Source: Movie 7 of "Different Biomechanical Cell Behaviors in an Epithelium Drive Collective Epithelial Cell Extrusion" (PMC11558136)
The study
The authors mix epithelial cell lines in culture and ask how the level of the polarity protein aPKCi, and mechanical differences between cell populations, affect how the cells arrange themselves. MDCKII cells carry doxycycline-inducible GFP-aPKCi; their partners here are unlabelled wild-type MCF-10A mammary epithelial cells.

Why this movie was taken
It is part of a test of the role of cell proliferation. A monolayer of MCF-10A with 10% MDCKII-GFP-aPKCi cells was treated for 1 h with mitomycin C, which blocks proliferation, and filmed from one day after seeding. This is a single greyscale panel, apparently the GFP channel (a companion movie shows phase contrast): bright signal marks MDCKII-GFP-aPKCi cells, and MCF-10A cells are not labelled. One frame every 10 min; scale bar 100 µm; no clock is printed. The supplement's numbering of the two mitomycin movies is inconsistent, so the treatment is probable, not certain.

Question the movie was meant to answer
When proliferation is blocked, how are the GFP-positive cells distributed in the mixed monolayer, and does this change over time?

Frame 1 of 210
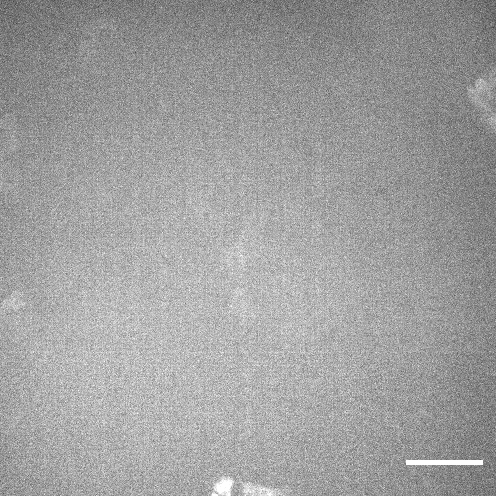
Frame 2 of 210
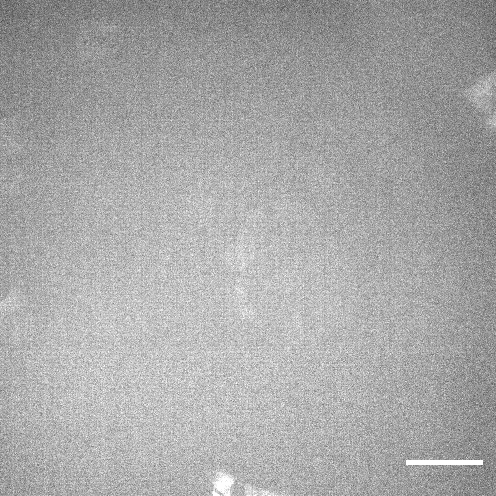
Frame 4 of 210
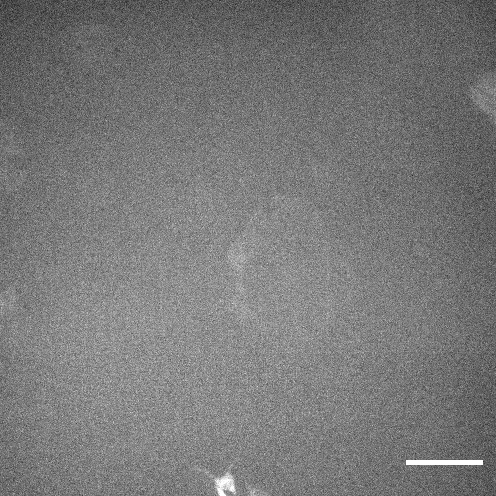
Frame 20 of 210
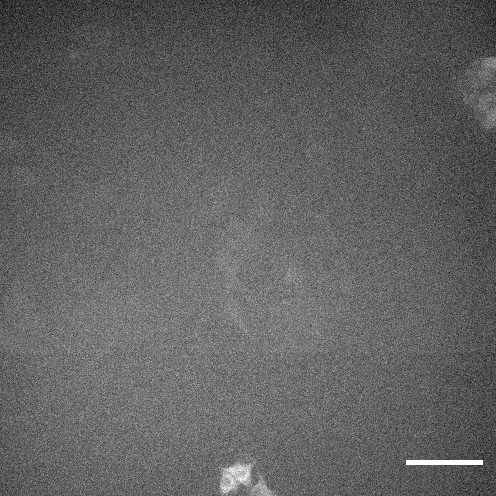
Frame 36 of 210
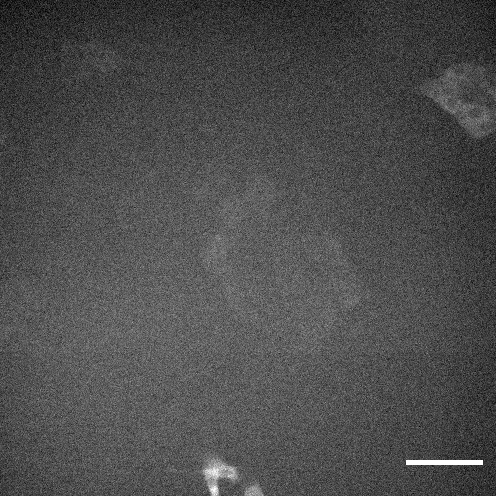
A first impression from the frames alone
Island area rises about 2.7-fold with nearly constant cell number. Measurements in the notes give roughly 165 x 185 µm growing to 280 x 275 µm, while phase counts stay near 20 cells and only one division is seen. Mean spread area per cell must more than double. DNA damage by mitomycin C can arrest cells that keep growing, so hypertrophy is plausible, but flattening at constant volume would look the same. This matters for the proliferation test: a blocked MDCKII population can still take territory from MCF-10A without adding cells.

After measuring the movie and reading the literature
One island triples in area without adding cells
In a mixed cell sheet probably treated to stop division, one large kidney-cell island roughly tripled its area in 35 hours while its cell count stayed near 15-20, so its cells each covered about three times more ground; a second, four-cell island in the same field hardly grew.

Untested first: no cell height, EdU, arrest marker or drug-treated pure culture exists here, so hypertrophy and the drug as cause are inference. The result is 1 of 2 fully visible islands in one field; the other, of about four cells, grew only about 1.2-fold.

When division is blocked, does an epithelial island stop growing? This large one does not. The companion phase film covers the same field and resolves single nuclei, so it settles what the fading GFP film cannot. The outline rises from 25,000 to 61,000 µm² by frame 126 and to 79,000 by frame 209. GFP agrees at both ends of its usable range; its bounding axes give the reader's 2.7-fold, the polygon 2.4. Cell number stays put: about 17-19 nuclei at the start, about 16 plus doubtful rim cells at frame 130, about 15-17 at the end. Small rim cells join midway, and one mitosis occurs at frames 19-23. Area per cell therefore rises 3.1- to 4.0-fold over 35 h, and 2.0- to 2.9-fold within the reader's frames.

The comparison films point the other way. By eye, islands in 2 of 2 untreated films fill with more, smaller cells as they grow, and the authors' plots show density and number rising in clusters. In the treated field, MCF-10A nuclei in one strip number 36 at both ends; the rest of the layer was not counted.

Hypertrophy or flattening? Nuclear profiles (13 each) grow from 292 to 527 µm², while the bright domed rim disappears and cells become thin sheets. Flattening is visible. Added volume is possible but not shown, because nuclei flatten as well. Gaps in the MCF-10A layer and dying cells may have provided room.

The source paper partly contains this. Fig. S2A plots a mitomycin-treated cluster, apparently another one, whose area rises about 3.5-fold in 35 h. The passages I read give no cell number for it and conclude that sorting does not need proliferation. They also say MCF-10A alignment was absent; tangential MCF-10A bands are visible along the upper edge late on, not quantified.

Arrested cells that keep enlarging are well known (PMC2815749, PMC10659931; abstracts only). What remains new is small: one island's flat cell count, implying that wider cells alone can extend territory within another cell type. Treatment is probable, not certain.

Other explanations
1) Constant-volume flattening into available space: for, wide lamellae, lost bright rim, gaps in the MCF-10A layer upper left at frame 1; against, nuclear profiles x1.8, though nuclei also flatten. Not excluded; about 0.4 as the main cause. 2) More cells, by division or by joining: for, one division and small granular GFP-bright cells that join the upper-left rim around frames 20-60; against, the final count (15-17) is no higher than the first (17-19). About 0.05. 3) Early outline misses dim cells: phase and GFP outlines agree at the start. About 0.02. 4) MCF-10A loss or departure makes room: rounded dead cells are seen and total MCF-10A number was not tracked; compatible with the best explanation, not excluded. 5) Overlap of MDCK lamellae over or under MCF-10A at the edge inflates the outline, perhaps by 10% (judgement). 6) A large-island or ordinary MDCK response without any drug role: untreated Movies 3 and 4 speak against it, but they were judged by eye and their islands differ in starting size.

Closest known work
Nearest paper opened: PMC11558136 (source, in part): area of a mitomycin cluster is plotted in Fig. S2A. What is left is only that the cell count stays flat, so area per cell rises. Abstracts only, not opened: PMC2815749, HT-1080 cells arrested by p21 keep growing, 15-fold more protein per cell; same principle, single culture, no neighbours. PMC10659931, enlarged arrested cells become senescent; same principle, no tissue. PMC6761181, brief mitomycin C changes migration, adhesion and secretion in corneal epithelial cells; no island area in the abstract. PMC13494834, epithelial monolayers released from confinement converge on a size despite different cell number dynamics; no second cell type in the abstract. Seven searches found no paper measuring a division-blocked island widening inside another cell type; as only titles and abstracts were seen, this is weak evidence of absence.

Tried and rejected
GFP-only area after frame 129 (display goes black); GFP intensity per cell as a volume proxy (fading signal and background); the s007 file as a second mitomycin movie (orientation film); proliferation as the cause (count flat, one mitosis seen); outline artefact (phase agrees). Movie 8 was not opened because it starts at day 4. The first nuclear script failed and was rerun. Results against the reading: four-cell island about 1.2-fold; rim cells join, making mid-film counts uncertain; one division occurs; polygon gives 2.4-fold, not 2.7.

